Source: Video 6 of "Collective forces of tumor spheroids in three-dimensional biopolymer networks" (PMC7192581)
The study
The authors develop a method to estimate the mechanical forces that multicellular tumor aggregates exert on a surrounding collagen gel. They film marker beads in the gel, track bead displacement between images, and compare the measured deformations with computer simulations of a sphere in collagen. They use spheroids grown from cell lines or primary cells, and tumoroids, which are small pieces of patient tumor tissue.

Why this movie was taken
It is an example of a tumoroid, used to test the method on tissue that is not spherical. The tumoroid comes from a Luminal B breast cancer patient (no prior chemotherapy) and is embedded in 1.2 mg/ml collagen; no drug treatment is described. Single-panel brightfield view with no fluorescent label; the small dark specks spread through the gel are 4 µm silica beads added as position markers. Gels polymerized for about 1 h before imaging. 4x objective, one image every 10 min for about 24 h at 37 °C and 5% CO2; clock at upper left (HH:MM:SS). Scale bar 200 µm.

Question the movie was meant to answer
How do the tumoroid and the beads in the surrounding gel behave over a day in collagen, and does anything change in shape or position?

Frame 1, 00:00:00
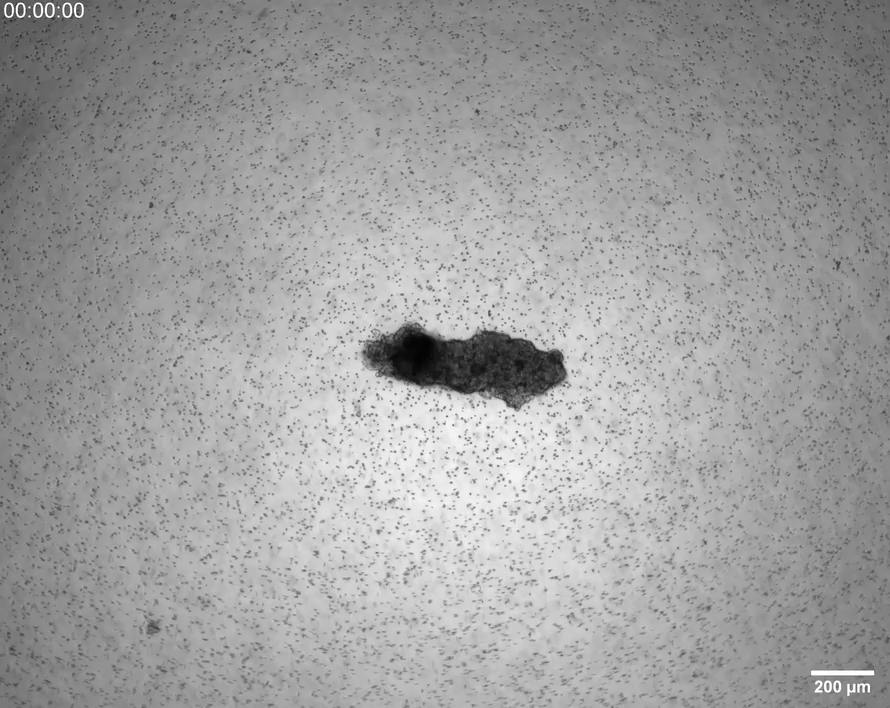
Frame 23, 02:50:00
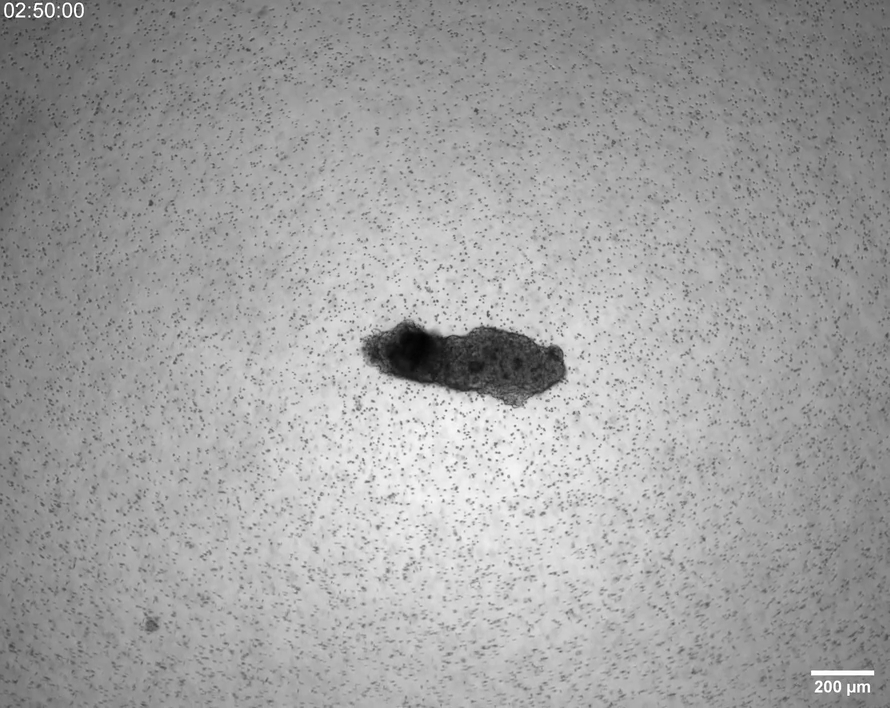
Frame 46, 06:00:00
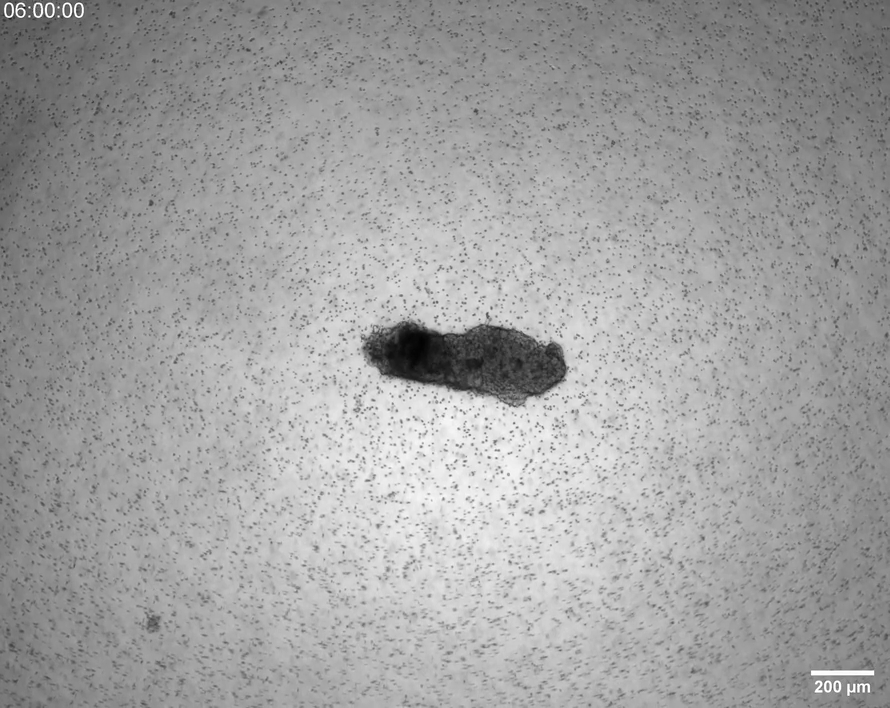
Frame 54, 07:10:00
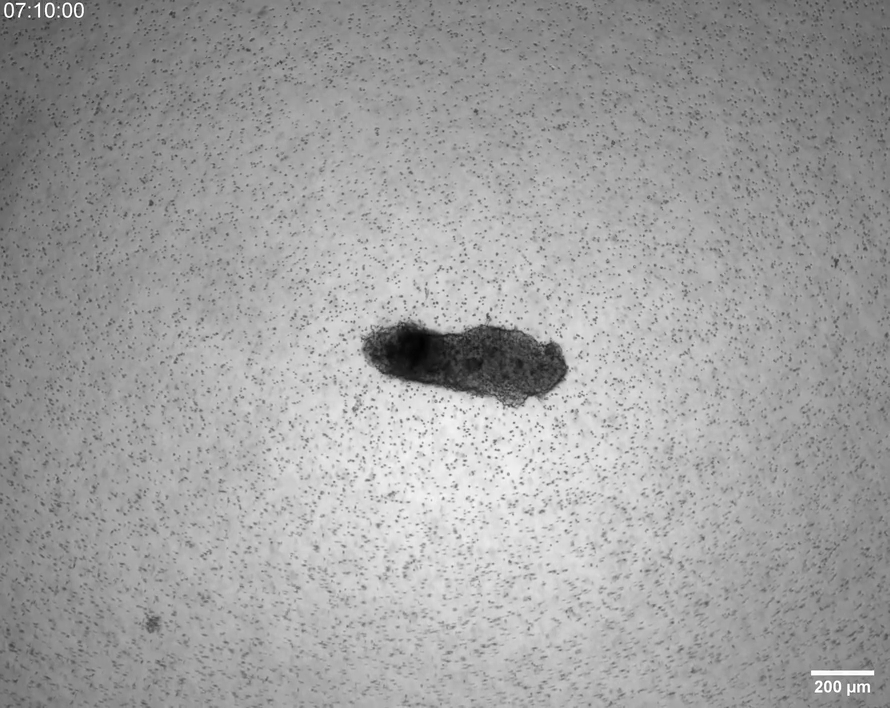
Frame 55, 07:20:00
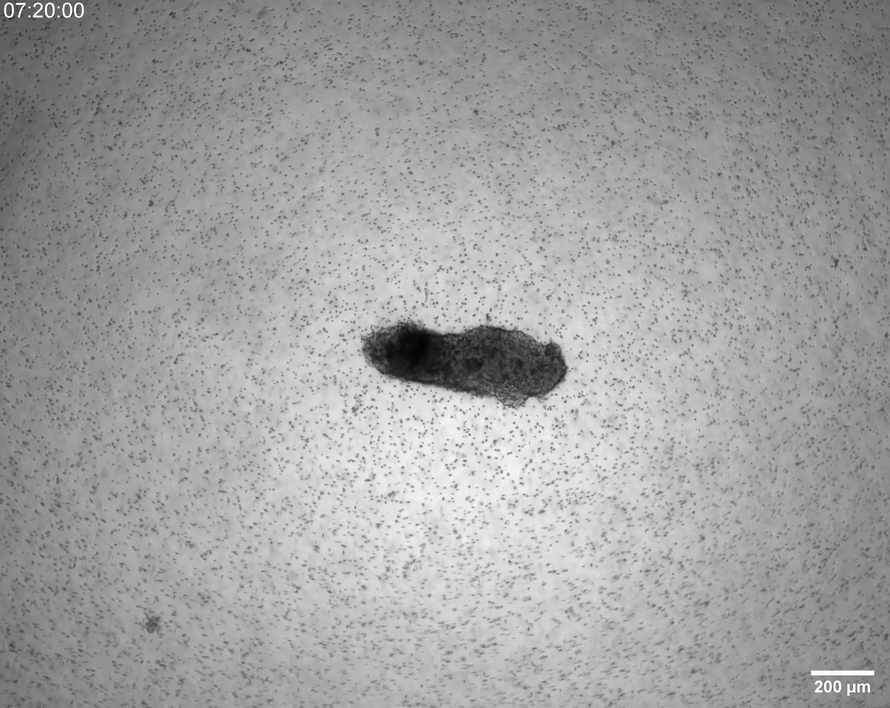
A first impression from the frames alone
The gel is drawn in while the tissue itself widens. Seen: beads above and below the tissue come about 34 µm closer together by 16:20, yet the tissue does not shrink. Its projected area grows by about a fifth and its length does not fall. Known: if a tissue contracts in bulk or rounds up under surface tension, its outline, above all the long axis of an elongated body, should shorten. Inference: the tissue more likely reels in or compacts collagen at its surface, or spreads along it, than pulls the gel in by shrinking. Simple surface-tension rounding fits poorly, because the elongation largely persists. Flattening in depth or a focus change could account for part of the widening.

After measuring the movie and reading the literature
Tumour piece widens while pulling gel in
Over a day in collagen, one piece of breast tumour drew the surrounding gel inward while its own outline grew by about a fifth in the image, closing some 30 micrometres of the gap to marker beads beside it; a similar pairing is already published for other tumour spheroids.

No depth view, collagen signal or inhibitor is available, so the cause cannot be settled here. What is seen in this one tumoroid is that gel and tissue edge move in opposite directions. After removing about 12.5 µm of shared drift, beads 150-200 µm from the two long sides approach each other by 39 µm at 16:20 and 41 µm by the end. Meanwhile the outline grows 19-21% in area at all nine settings; width rises about 15%, length 4%. Bead sharpness halves, but matching blur adds at most about 3%.

Near the edge, the long margins advance 16-19 µm, and beads that began 50-75 µm outside end up about 30 µm away by frame 120. Of 23 beads starting 15-30 µm outside, two were tracked at 6 h and none at frame 98, while 35 of 36 at 50-75 µm were tracked at 6 h. Kymographs show bead lines running into the edge. By the end, however, many beads farther out are also lost (20 of 36; 21 of 42 at 75-100 µm), so late loss is not overrun alone. Where lost beads go is unknown.

The reader's point that the tissue does not pull by shrinking holds. The idea that it spreads along its surface is only partly supported: right-lobe texture spreads 14-16% across and 11-14% along (an imposed 10% read as 9.4%), which suggests dilation in projection. Against that, the whole outline lengthens only 4%, only 23-31 of 42 points pass the closure test, and the left lobe was not tracked. Falling density to 6 h fits flattening; the later rise fits growth, swelling or changed optics. Surface traction is inferred.

Of three other samples measured, two enlarge clearly while beads come in: a Luminal B spheroid, and a triple-negative one, which keeps its size for about 9 h before invading. A glioblastoma spheroid grows only 3-4%. The other tumoroid opened was not measured; Video 7 is this same tumoroid.

The paper plots the inward displacement and shows the pairing for a triple-negative spheroid without discussing it in the passages read. Fig. 4-S1 was not opened. Expanding glioblastoma spheroids with inward gel are the nearest published case; growth near the surface with pulling farther out is another. This is one more example, in untreated patient tissue. A confocal stack with a membrane dye and collagen reflection would separate flattening from volume gain.

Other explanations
1. Flattening at constant volume (about 25% as main cause; likely contributes early). For: to 6 h, area +9%, summed optical density -3%, mean density 1.54 to 1.37. Against: summed density later +18% with area +21%, weak because brightfield density reflects scattering and focus.
2. Volume growth or swelling (about 20%, overlapping). For: later density rise, dilation on both axes. Against: no cell or volume count; growth alone would push gel outward, yet all shells move inward.
3. Cells added at or spreading along the rim (about 15% as main cause). For: protrusions and single cells appear at the edge, a first small one by frame 46; interior length strain does not match the outline. Against: interior dilation.
4. Roll of the tissue about its long axis (about 10%). For: interior motion is asymmetric. Against: both long sides advance after drift correction.
5. Focus or threshold artefact alone: simulated blur gives at most about 3 of 20 points; a focal-plane change is not excluded as a contributor.
6. Bulk in-plane contraction: rejected; length and width do not fall.
7. Surface-tension rounding: outline smooths (solidity 0.88 to 0.94), but length rises 4%; not the main cause.

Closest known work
Nearest: PMC11069407 (opened by passages): glioblastoma spheroids given YU252 expand (example 135 to 146 µm radius) while gel moves inward and beads gather at the surface; simulation attributes it to cell-matrix interaction at low surface tension. Same: opposite motion of spheroid and gel. Differs: drug-treated, cell line, round. Left as new here: one untreated, elongated patient tissue piece, with right-lobe dilation measured.
PMC4896628 (opened): CT26 kymographs, collagen near the surface pushed out by growth, collagen about 30 µm beyond pulled in. Same: growth plus pulling. Differs: here I find no reliable outward-pushed layer.
PMC11078555 (opened): breast and cervical explants, matrix displacement and equivalent radius. Same: patient tissue. The passages read show no margin-to-bead overrun; I did not read it whole, so it may narrow what is new.
PMC13639091 (opened): fibroblast spheroids gain area and contract collagen.
PMC4791242 (abstract opening only): spheroid contracts matrix before invasion.

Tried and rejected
Focus blur as sole cause. Threshold choice. Drift: real, about 12.5 µm, removed.
Against my reading: in the first pass, beads 0-50 µm outside a box-defined top edge appeared to move outward by 8-14 µm. From the true margin, tracked beads move inward, except one bead starting 5-15 µm off the bottom edge (2 µm outward at frame 46). I judge the outward values mistracking onto tissue or cells, but a thin outward-pushed layer, as in PMC4896628, is not excluded.
Interior tracking first failed on a software argument, one rerun returned nothing; checks replace them. In other movies near-margin beads were often lost or jumped (Video 12 nearest shell -75, -54, -85 µm), so only the trend is used.

